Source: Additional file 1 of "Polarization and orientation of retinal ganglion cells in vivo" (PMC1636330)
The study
The authors use time-lapse microscopy of zebrafish retinal ganglion cells (RGCs), in live embryos and in dissociated culture, to ask how these neurons become polarized and whether intrinsic or external cues are involved.

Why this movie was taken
It is the culture part of the study, with cells removed from the retina. Retinas of ath5:gfp transgenic embryos (about 25 to 28 h after fertilization, just before or around the onset of RGC differentiation) were dissociated and the cells seeded at low density on laminin-covered coverslips. Cytoplasmic EGFP (green) is driven by the ath5 promoter and marks RGC precursors and RGCs; it is shown only at the beginning and end, and the rest is greyscale transmitted light. Single panel. Two GFP-expressing cells are labelled a and b; "st." labels are the authors' differentiation stages. Other cells in the field are unlabelled. The printed clock (hours:minutes:seconds) runs from 0 to 24:50:00, about 10 min per frame. Scale bar 20 µm.

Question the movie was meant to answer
How do the shape and surface activity of isolated RGCs change during about the first day in culture, and do they polarize without the surrounding tissue?

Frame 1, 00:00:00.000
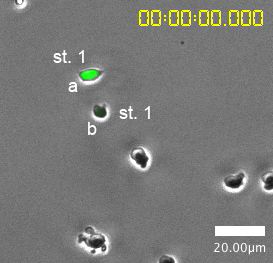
These cells are young zebrafish retinal neurons and precursors, cut off from the neuroepithelium that normally surrounds them. In the retina, an RGC precursor spans from apical to basal surface; after its last division the RGC settles basally, retracts its apical process and sends an axon along the laminin-rich basal surface. That polarity could come from inside the cell or from neighbours and matrix. Here the retinal neighbours are gone and laminin coats the coverslip, so it offers adhesion, probably through integrins, without an obvious direction. A local laminin contact can by itself select the axon in cultured zebrafish RGCs (PMC3087191), so an even coat should leave the choice largely to internal actin and microtubule organisation, although patchy laminin or the few other cells nearby could still bias it.

At the start, neither a nor b has a neurite, and both are scored stage 1. Both have the ath5 promoter active, with EGFP strong in a and faint in b; b may have switched it on more recently, though brightness alone cannot show that. Cell a is spindle-shaped, about 10 µm long with one tapered end, possibly a remnant of its epithelial form. Cell b is compact, about 6 µm across, with a small bump on one side. Several unlabelled cells carry rounded bulges resembling blebs; the most heavily beaded one could be blebbing or dying, and a single frame cannot separate these.

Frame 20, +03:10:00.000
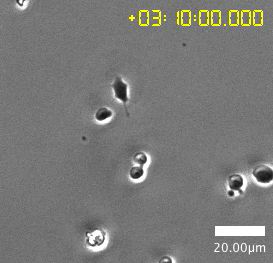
Cell a is testing directions rather than committing to an axis. It turns, moves about 15 µm to lie near b, and by 2:00 draws out a process about 6 µm long toward the lumpy unlabelled cell, when the authors score it stage 2. Ten minutes later that process is gone and one stands on the opposite side; over the next hour processes alternate between the two ends, both at 2:50, only the far end at 3:00, only the near end again at 3:10. So neurites can start without retinal neighbours, but each is reversible, probably because actin protrusions gain laminin adhesion and microtubule support only briefly. In other cultured zebrafish RGCs at stage 2, an axonal microtubule marker likewise passes from one neurite to another (PMC3087191).

Cell b stays stage 1, compact with small changing bumps, but its displayed EGFP rises about threefold between 0:00 and 2:00, which suggests that its ath5 promoter was switched on more recently than a's and its reporter is still accumulating. The somata come within a few micrometres of each other at 2:20 without clearly touching.

The lumpy unlabelled cell rounds up by 2:30 and at 3:10 is two touching spheres: a division or one very large bleb, since separation is not seen. The heavily beaded cell has shrunk and turned refractile, which favours dying. The EGFP overlay ends after 2:00.

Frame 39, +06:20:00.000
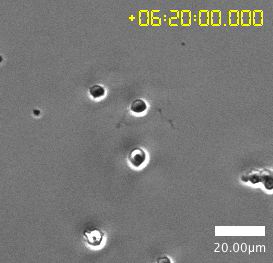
Cell a changes from a shape-shifting, spread cell into a rounded body with very thin, branching neurites, which the authors score stage 3 from 5:00. Before that it keeps sampling directions: a process sweeps sideways at one end, and around 4:00 to 4:20 both ends carry one. The soma then rounds up and a single process runs from it at 4:50, about 14 µm to a small growth cone with fine filopodia ahead of it. By 5:20 this forks, and by 6:20 faint arms lie on both sides with tips about 22 µm apart. At 5:50 the arm on b's side reaches toward b and appears to touch it. Probably actin-driven, laminin-adhering tips now do most of the exploring while contraction rounds the soma. The cell grows neurites without retinal tissue, but its axis is still unsettled, and no arm can yet be called the axon.

Cell b changes outline, briefly shows a short spike, then moves about 10 µm past a by 6:20, motile but without a lasting neurite.

The two-lobed unlabelled cell is a single elongated body by 3:30 and round by 3:40, so no division is completed. Retraction of a large bleb or failed cytokinesis would both fit.

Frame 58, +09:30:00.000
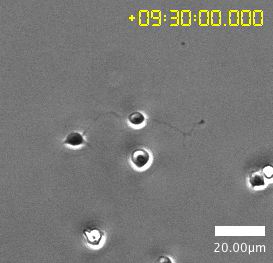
Cell a is starting to favour one side, though it has not committed. Its arm on the side away from b keeps its course throughout, with the tip about 16 µm from the soma at 6:20, about 32 µm at 9:00, then back to about 26 µm at 9:30 with a small side branch left behind. The opposite arm swells into a growth-cone-like tip and curls round by 7:40, then splits: at 8:00 to 8:20 one branch reaches the round unlabelled cell and soon beads and disappears, while another runs to b. Probably microtubules stabilise the first arm's shaft while actin at its tip still advances and retreats. This suggests early self-polarization on laminin, but that arm is only a candidate axon.

Cell b crawls about 20 µm, cycling between pointed, rounded and angular shapes without a long independent neurite. A faint thread joins it to a in most frames from 8:00 to 9:30, following b as it moves. It appears where a's curling arm had just been, so it is most likely a's neurite. Cell a's bias therefore develops while it touches another neuron, and contact cues are not excluded.

The cell below a stays a single round body, so nothing has come of its earlier two-lobed shape.

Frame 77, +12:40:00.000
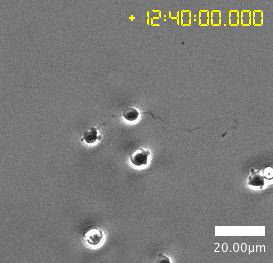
Cell a is becoming clearly asymmetric: the arm facing away from b now looks like an early axon. Its reach is about 32–35 µm between 10:00 and 11:40, then a little over 40 µm by 12:10. By 12:40 the tip has hooked back, so the growth cone can still turn without retinal tissue to guide it. The side branch left behind at 9:30 first competes, lengthening to about 12 µm by 10:30, then beads and is gone by about 11:30, while the main shaft persists. Probably microtubules and membrane supply favour the shaft while actin keeps steering the tip. The arm toward b stays short and changeable. This strengthens the self-polarization reading, although axon identity is not tested by a molecular marker here.

Cell b shuttles toward and away from a by up to about 10 µm, alternating between rounded and angular, and ends knobbly without a clear neurite of its own. When b draws away at 10:30–10:40, the thread between them is left as a free-ended arm still attached to a, so that arm belongs to a. It spans the gap again at 11:10 and from 11:50 to 12:30, when b tapers toward it. Repeated contact with b could therefore contribute to a's bias.

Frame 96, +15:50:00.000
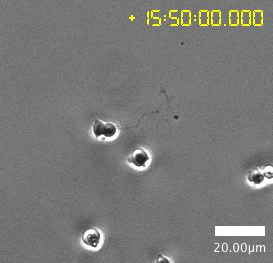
Cell a keeps its axis but is re-routing the end of its candidate axon. The arm still leaves the side away from b, but its reach falls from about 36 µm at 13:10 to about 31 µm at 13:40. From about 14:50 the shaft forks partway along, and a newer arm grows from the fork at an angle to the old one. By 15:30 there are two: the original, ending in a compact dark tip that is still attached, and the newer one, which by 15:50 reaches as far, about 27 µm, although a's soma has moved about 10 µm. Probably actin-based adhesion weakens at the old end while microtubules preserve the proximal shaft and begin to supply the new arm.

Cell b, now scored stage 2, puts out a process about 9 µm long from about 13:20 to 14:10, with a second short one on another side by 14:00; neither is maintained. The somata touch by 14:20, overlap as one oval at 15:20, and are distinct again by 15:50, so they stacked rather than fused. Mutual adhesion, perhaps aided by neurite traction, probably holds them together. Cell a's asymmetry preceded this soma contact, though not its neurite contacts with b.

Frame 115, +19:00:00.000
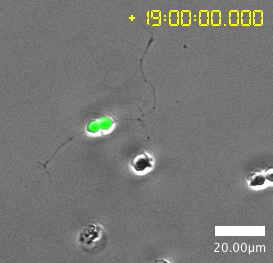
The two contacting neurons now grow neurites in opposite directions, and the authors score both as stage 3 from 16:40. EGFP returns in both somata from 16:00, so two ath5-positive cells have stacked and survived. The formerly faint cell b now appears about as bright as a, consistent with continued promoter activity or EGFP accumulation, though overlay saturation limits the comparison.

Cell a completes a change of route. Its original, dark-tipped end shortens to a stub at 16:20–16:50 and is absorbed into the shaft by about 17:10, while the newer arm takes over as the candidate axon. That arm first curls back, its tip only about 21 µm from the soma at 17:00, then straightens and regrows to about 37 µm by 18:00 and about 40 µm by 19:00. So the proximal shaft, rather than a particular growth cone, is what the cell has stabilised. From about 16:40 a second thin branch leaves the shaft near the soma and points to the round unlabelled cell.

The other soma, probably b, sprouts a branched process from its far end at 16:00–16:10. The sprout thins and swings round, then extends to more than 20 µm, b's first lasting neurite. Growing away from a, it may be oriented by contact, or by its own internal polarity.

An unlabelled, EGFP-negative cell, the one that was heavily beaded at the start, swells at 16:40 and is pale and granular by 16:50, probably lysing.

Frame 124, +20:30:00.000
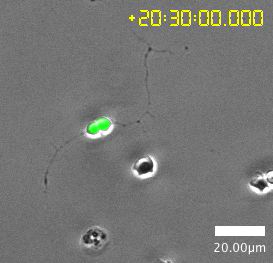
The two contacting neurons keep their opposite axes while their growth cones continue to probe and steer. Cell a's candidate axon first buckles and pulls back: its dark tip falls from about 38 µm from the soma to about 29 µm by 19:30. It then straightens and recovers to about 35 µm by 20:00. By 20:30 its end has split into two fine arms, spreading at a wide angle. The split is probably a growth cone dividing as two actin-rich zones advance; whether microtubules will stabilise one arm cannot be seen. The side branch near the soma, which has pointed to the unlabelled cell since about 16:40, is still prominent at 20:00 but fades by 20:20. It has retracted or become too thin to see, while the main route survives.

The neurite probably belonging to b lengthens only from about 25 to 29 µm, after a brief dip, and its end bends into a smooth curve. EGFP stays strong in both somata.

The nearby unlabelled cell keeps changing its short protrusions but grows no neurite, so laminin alone is not enough here.

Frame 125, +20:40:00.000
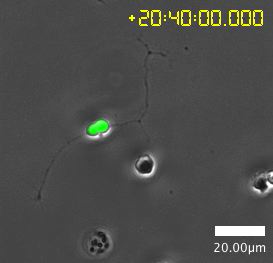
The two neurons are now behaving differently at their far ends: the neurite probably belonging to b surges outward while a's candidate axon takes up slack. In only 10 minutes b's tip advances about 6 µm, reaching about 35 µm from its soma, much faster than its net gain over the previous hour and a half. The small irregularities along its shaft give way to a smooth arc. Probably actin-rich filopodia at the tip gain a grip on laminin and pull, tensing the shaft while microtubules and membrane follow. Image contrast and noise change at this frame, so the fine extensions now seen at the tip may not be new.

Cell a keeps both terminal arms, but the fork draws back by 1–2 µm and one arm shortens from about 10 to about 7 µm. The proximal bend sits nearer the soma, and the side branch that points to the unlabelled cell is visible again there, either regrown or simply easier to see. Tension between soma and tips probably repositions this flexible shaft, and neither arm has yet won.

That unlabelled cell retracts its corners and rounds up, still without a neurite.

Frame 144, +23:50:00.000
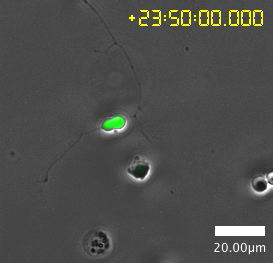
Cell a now commits most of its growth to one route, so its candidate axon looks much more established. The fork resolves within an hour: one arm surges from about 6 to 17 µm between 20:40 and 20:50, re-branches by 21:10 and runs out of view by about 21:30, at least 50 µm from the soma, while the other is gone by about 21:50. Probably microtubules invaded the winning arm. The shaft later straightens. A new side branch appears from about 22:40, reaches about 14 µm at 23:40 and shortens to about 9 µm by 23:50, so exploration continues behind the leading tip.

The neurite probably belonging to b peaks near 41 µm at 21:10, then slowly draws back to about 34 µm. The paired somata meanwhile shift about 6 µm toward a's axon, almost erasing its proximal segment, which suggests that axon is winning a tug-of-war. The branch near a's soma persists and becomes clearer.

The unlabelled neighbour gains faint EGFP from about 21:40, suggesting late ath5 promoter activation. It remains bumpy and neurite-free, so its earlier failure to sprout may reflect immaturity rather than an inadequate response to laminin.

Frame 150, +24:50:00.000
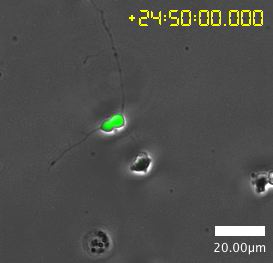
By the end of the day, cell a holds one long axon-like neurite while the neurite probably belonging to b loses ground. Cell a's candidate axon still runs out of view, and its bend near the soma is gone by 24:10, so the shaft now leaves the soma directly and swings straighter. The somata barely move, so this hour shows slack being taken up in the shaft rather than the paired cells being hauled along it, which tempers my tug-of-war reading. The distal side branch swings and lengthens to about 12–14 µm.

The b neurite also straightens, but shortens from about 34 to 27 µm, with a brief re-extension at 24:40. Probably actomyosin tension outpaces tip adhesion.

The branch near a's soma appears to reach the weakly EGFP-positive neighbour at 24:20–24:40, then fades; that cell stays angular and neurite-free.

Overall, RGCs can polarize without retinal tissue, but slowly and reversibly. In the zebrafish retina the axon instead extends directly from the basal side, without a prolonged multipolar phase (PMC3087191). Cell contact remains a possible influence on their axes here.

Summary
Isolated RGCs build an axis gradually from competing, reversible protrusions. Probably actin explores and grips laminin, while microtubules stabilise the surviving shafts. At 0:00, cells a and b lack neurites. Cell a crawls and changes shape, alternates short processes between its two ends from 2:00 to 3:10, then rounds up and bears thin neurites (stage 3 from 5:00). From 9:30 the arm facing away from b is favoured, reaching a little over 40 µm by 12:10, while the other arm stays short and repeatedly touches b. The candidate axon then changes route: a newer arm from its shaft takes over between 15:00 and 17:10 as the original end is absorbed.

Cell b lags, crawling and changing shape without a lasting neurite, although its EGFP rises from 0:00 to 2:00. It shows transient processes at 13:20–14:10, and the somata touch by 14:20. From 16:00 the soma that is probably b sprouts a lasting neurite away from a, and both cells are scored stage 3 at 16:40. Between 20:40 and 21:30, one arm of a's terminal fork surges and leaves the view. By 24:50 that long neurite runs straight, while b's has fallen from a peak near 41 µm to about 27 µm. One unlabelled neighbour lyses by about 16:50.

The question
Partly answered. RGCs removed from the retina change from mobile, protrusive cells without lasting neurites (0:00–3:10) to rounder cells with long neurites (6:20 onward in a), as surface activity shifts mainly to neurite tips and branches. Cell a shows clear morphological polarization: one arm dominates by 9:30–12:40, before soma contact, and its shaft keeps that side to 24:50 even though its distal end is replaced. Surrounding retinal tissue is therefore not required. Independence from other cells is not shown: a's opposite arm touches b in most frames from 8:00 to 9:30 and again around 12:00, and b's lasting neurite follows soma contact. Laminin is also not neutral, since local laminin contact selects the axon in cultured zebrafish RGCs (PMC3087191); here it should only lack direction. Only two cells were followed, neurite ownership is uncertain after stacking, and no axon marker, polarity marker or perturbation was used.

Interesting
1. The paired neurons point their main neurites in opposite directions (16:40–24:50). Soma contact might repel neurite initiation or orient internal polarity. The geometry is clear, but the cause is a guess from one pair. Many pairs could be compared with single cells and bead contacts, with cadherin function blocked and an axonal microtubule marker such as Kif5c560 followed; centrosome position would be a poor readout, because it shows no bias relative to the axon in cultured RGCs (PMC3087191).

2. An unlabelled neighbour gains faint EGFP from about 21:40 yet stays neurite-free. It may have switched on ath5 in culture, suggesting that promoter activation and neurite growth can be separated in time. Cell b offers a parallel: its EGFP rises by 2:00 but its lasting neurite starts at 16:00. Confidence is moderate, because the neighbour shows no displayed EGFP at 0:00–2:00 or 16:00–21:10, but EGFP was not shown between 2:10 and 15:50 and the overlay is thresholded. Continuous calibrated fluorescence and RGC markers would test this.

3. Between 20:40 and 24:50 the paired somata shift, a's proximal bend disappears and both neurites straighten as b's shortens. Tension might couple the two neurites and influence which survives. Straightening is clear, but the mechanical link is speculative. Laser-cutting one neurite and measuring recoil, traction forces and growth of the other, with and without myosin II inhibition, would test it.

